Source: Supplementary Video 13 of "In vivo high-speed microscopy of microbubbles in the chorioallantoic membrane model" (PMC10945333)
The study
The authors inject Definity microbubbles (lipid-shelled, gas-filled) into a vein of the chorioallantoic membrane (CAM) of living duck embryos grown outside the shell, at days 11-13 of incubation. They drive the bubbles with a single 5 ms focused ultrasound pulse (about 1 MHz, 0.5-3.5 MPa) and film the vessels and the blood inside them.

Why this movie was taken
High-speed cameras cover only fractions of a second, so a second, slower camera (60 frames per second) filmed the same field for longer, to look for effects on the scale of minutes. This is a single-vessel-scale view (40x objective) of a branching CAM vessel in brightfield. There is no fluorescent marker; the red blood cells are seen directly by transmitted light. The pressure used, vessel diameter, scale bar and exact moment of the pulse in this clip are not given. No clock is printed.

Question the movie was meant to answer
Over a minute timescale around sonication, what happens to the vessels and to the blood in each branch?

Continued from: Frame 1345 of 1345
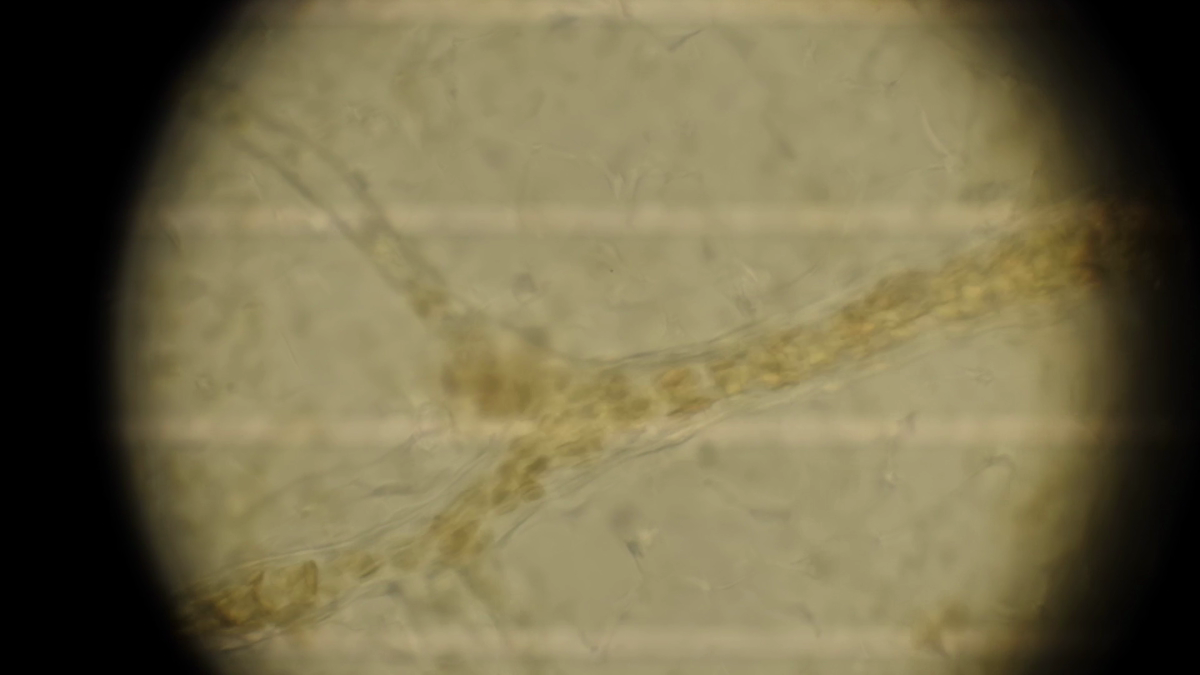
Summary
Red cells, visible by their haemoglobin, run through a junction of this respiratory membrane. Times assume 60 frames per second. From the first frame the vessels narrow smoothly: by about 10 s the upper branch has lost a third of its width, and by about 15 s the limb beside the lower branch has lost over a third. The opposite limb loses about a third. Red cells thin out and capillaries next to the junction lose their moving cells by about 12 s. In the angle between the upper branch and the lower-branch limb, a small dark spot grows into a mass about as wide as the narrowed main vessel; its core stays still while blood passes. Cells in the upper branch, moving away from the junction at 17-18 s, creep at a third of that speed after 21.7 s. The branch ends nearly empty while the main vessel still flows.

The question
The movie answers much of it. Every vessel narrows; the lower-branch limb then partly reopens, to about a fifth below its start, while the upper branch stays a third narrower. The narrowing is real: stroma on opposite sides of the main vessel moves closer, while distances along it hold. Flow nearly stops in the upper branch only. The authors' caption reports complete cessation there, from downstream events; I see near-arrest, with an open, mostly plasma-filled lumen. Nothing marks the pulse and narrowing is already under way at the start, so these frames alone cannot assign the cause. Main-vessel direction is unresolved and plasma leakage would be invisible. Absolute times are uncertain: a sister clip's clock advances about 0.04 s per frame, which would make this clip nearly a minute.

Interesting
1. Every branch narrows together and dilution follows. Contraction of mural cells, conducted along the wall, or pressure loss from bleeding elsewhere could do this; another clip of this study, captioned as constriction from leakage outside the view, also shows its vessels shrinking. I am confident of the narrowing, not its cause. Diameter before the pulse, bubble-free and sham controls and a vasodilator would test it.

2. A stationary mass forms at the upper branch's inlet, and that branch then loses flow. In channel models red cells linger at the apex of diverging junctions (PMC11480766), but only for a time. A clot, or red cells leaked beside the wall, fits better with its growth. I am confident that it is stationary, less so that it blocks the branch; slower flow could itself let cells collect. Focus stacks, a thrombocyte or fibrin label and a view farther along the branch would separate local from downstream obstruction.

3. Capillaries near the junction fall silent while a loop farther off keeps flowing, at similar focus. This suggests local loss of exchange surface, with moderate confidence. Labelled plasma would show whether they are closed or merely free of cells.

4. A dark patch on the opposite limb's wall keeps its site from the first frame to the last. It is probably an adherent cell or wall feature, and appears unrelated to the flow loss.

